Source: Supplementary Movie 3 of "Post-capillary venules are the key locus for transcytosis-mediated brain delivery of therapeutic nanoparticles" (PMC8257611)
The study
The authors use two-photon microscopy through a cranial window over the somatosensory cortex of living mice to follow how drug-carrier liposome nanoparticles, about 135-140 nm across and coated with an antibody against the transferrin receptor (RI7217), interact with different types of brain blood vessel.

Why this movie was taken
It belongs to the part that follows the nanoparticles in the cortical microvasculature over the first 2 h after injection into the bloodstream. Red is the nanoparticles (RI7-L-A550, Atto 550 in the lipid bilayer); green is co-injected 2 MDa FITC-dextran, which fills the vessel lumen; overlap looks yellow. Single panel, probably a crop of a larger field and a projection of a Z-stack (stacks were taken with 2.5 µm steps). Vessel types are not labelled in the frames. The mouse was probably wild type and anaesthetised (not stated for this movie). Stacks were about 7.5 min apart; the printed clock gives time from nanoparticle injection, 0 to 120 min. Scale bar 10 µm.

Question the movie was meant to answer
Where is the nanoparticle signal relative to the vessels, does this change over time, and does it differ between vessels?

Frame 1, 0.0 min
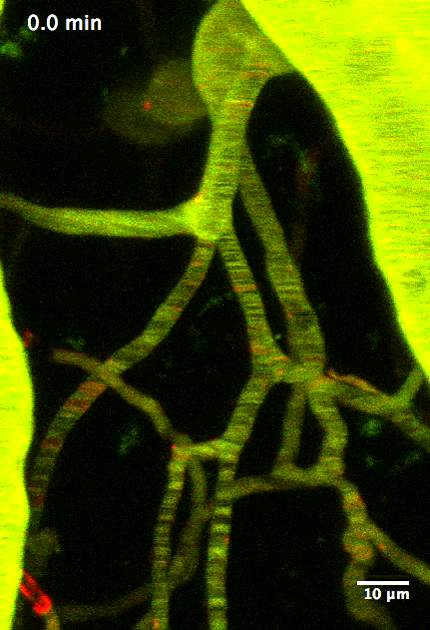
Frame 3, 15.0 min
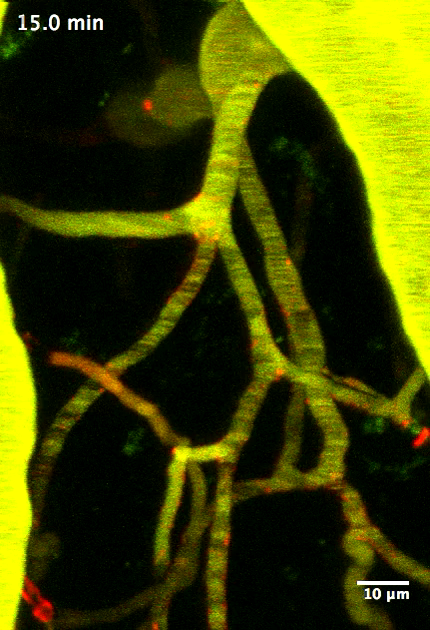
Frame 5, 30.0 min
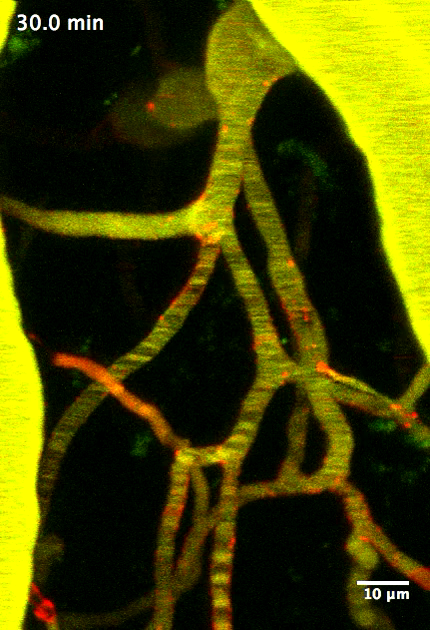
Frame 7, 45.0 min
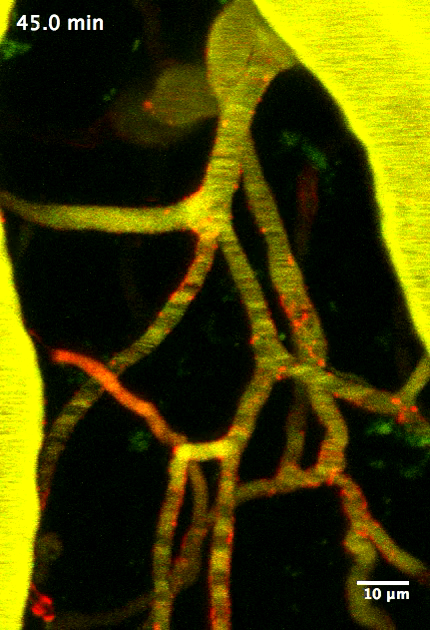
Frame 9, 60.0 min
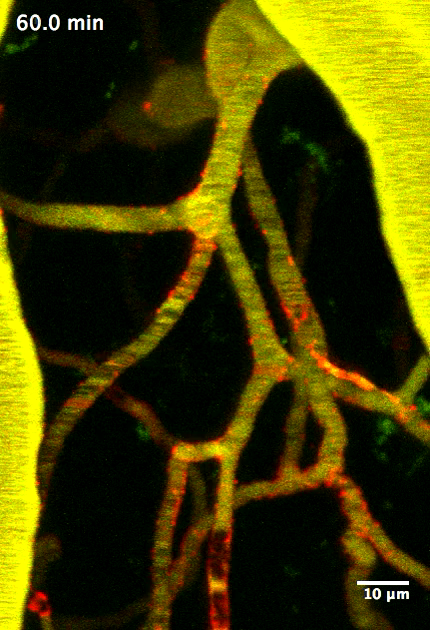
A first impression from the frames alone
A slow capillary concentrates nanoparticles relative to dextran, then loses the pool within one interval. Seen: nanoparticle signal rises strongly against dextran from 7.5 to 45 min in a capillary lacking red-cell bands. At 52.5 min both labels are much lower and only scattered wall spots remain. Inference: passive filling alone would keep the two labels in their bulk ratio, so liposomes were selectively retained or dextran selectively lost, yet most were not irreversibly bound. Possible mechanisms are weak multivalent wall contact, liposomes caught at a cell plug that passes plasma, or sieving at a constricted end. This makes an intravascular particle trap that could be mistaken for endothelial uptake.

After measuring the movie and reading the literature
One blocked capillary gathers nanoparticles, then loses them
In one brain capillary that looks blocked at its outlet, drug-carrier liposomes built up for 45 minutes while the smaller dextran tracer stayed level, then most of the signal went within 7.5 minutes; straining by a leaky blood-cell plug fits best but was not tested directly.

This is one event in one capillary, the only one of 6 measured paths in the movie to behave this way. No test of mechanism could be run: particle mobility, flow direction, the plug and untargeted particles are not in these files.

What is seen: the thin left capillary has no red-cell bands. From 0 to 45 min its liposome signal climbs 2.6-fold while mean dextran stays level, taking red/green from 0.95 to 2.48; the 5 other paths rise less (1.2- to 1.8-fold). At 52.5 min both labels fall to about a quarter to a third. Bleed-through or FITC loss cannot explain a rise carried by red.

Three details bear on cause. The ratio is 3.7 at the left end and 2.0 at the bridge, and the gradient steepens with time. Red fills the lumen as green does, whereas the lower capillaries show a wider red outline from wall binding. During build-up the lumen stops at a square face 4-5 um short of the venule; in the next two frames it reaches it.

The best reading is a leaky plug at the outlet, most simply a blood cell, that passes plasma and dextran but holds back liposomes until it clears. Binding fed from the open bridge should be strongest near the bridge. Freely diffusing liposomes would leave within minutes (estimate), so slow inflow or reversible contact must maintain the pool.

Several results go against a simple version. Raw red is not highest at the left end, and local dextran loss there exaggerates the gradient. A square end is seen again at frame 10 without enrichment. The ratio stays above that of fast vessels after the drop. Dextran falls too, so cell refilling or narrowing may share in the loss.

Other movies give little: 0 of 3 repeat the event. Movie 6 shows a 20-39% rise in 5 of 8 bins, but away from the visible cell and with wall binding possible; Movie 7 is flat. Movie 1 gave no excess over its time-reversed control.

Fig. 3d prints this field at 7.5 and 120 min only and misses the event. The Peer Review File holds the principle: Response Fig. 6 shows a white cell halting nanoparticles for 1-3 min while dextran continues, without extra binding; the Discussion keeps a sentence. Beads of 1 um are known to lodge in obstructed cortical capillaries (PMC5919759). What is added is a measured 45 min build-up, ratio gradient and loss in one vessel. The warning about mistaking such a pool for uptake is fair for red-only readings, but the authors exclude red that overlaps dextran.

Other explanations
1. Weak, reversible multivalent contact with the wall in stagnant plasma (about 20%, may add to sieving). For: targeted particles, long residence. Against: no wall halo; particles entering from the bridge should bind first near it, but ratio gain is larger at the far end. Not excluded: no untargeted control in a stalled capillary. 
2. Dextran loss, FITC bleaching or bleed-through (under 5% as main cause). Against: mean green is flat while red rises 2.6-fold. Local green loss at the left end (0.78-0.99) may exaggerate the gradient. 
3. Depth, focus or drift (about 5%). For: the visible path changes between frames 7 and 8, and the bridge dims too. Against: registration shift under 1 px; no other path loses more than 37%; a fixed offset cannot give a gradual rise. 
4. Endothelial uptake (under 5%). Against: luminal profile and loss in one interval. 
5. Capture in a soft clot or fibrin mesh (about 5%). For: would hold particles and could be flushed. Against: dextran fills the segment evenly.

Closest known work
PMC8257611 (source, opened, with its Peer Review File): nearest. Same particle, tracer and tissue; a white cell holds particles while dextran passes for minutes. Differs: no 45 min build-up, no end-weighted ratio gradient, no sudden loss. 
PMC5919759 (opened, passages): 1 um microspheres that circulate freely become stalled in spontaneously obstructed mouse cortical capillaries and mark the wall with DiI; plasma dye fills stalled capillaries. Same principle; differs in particle size, and no time course against dextran was seen in the passages read. 
PMC9608573 (opened, passages): review of TfR-targeted nanoparticles; obstructed flow may limit delivery; no luminal trapping seen. 
PMC10495839, PMC12340613, PMC8962364, PMC9204343 (search openings only): stalled or plugged capillaries, no nanoparticle-versus-dextran comparison in what was shown. 
Left as new: the measured time course, ratio gradient and loss in one vessel.

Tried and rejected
Bleed-through, bleaching and drift as main causes. A wall-binding halo: absent here, present in the lower capillaries. Movie 1 search for trap-and-flush events: time-reversed control gave as many or more; several candidates were single spots or compression steps. First Movie 6 measurement included wall spots and the moving cell; repeated with an eroded core, still only partial support, with the larger rise away from the cell. Search for published in vivo particle filtration by a cell plug found nothing closer.

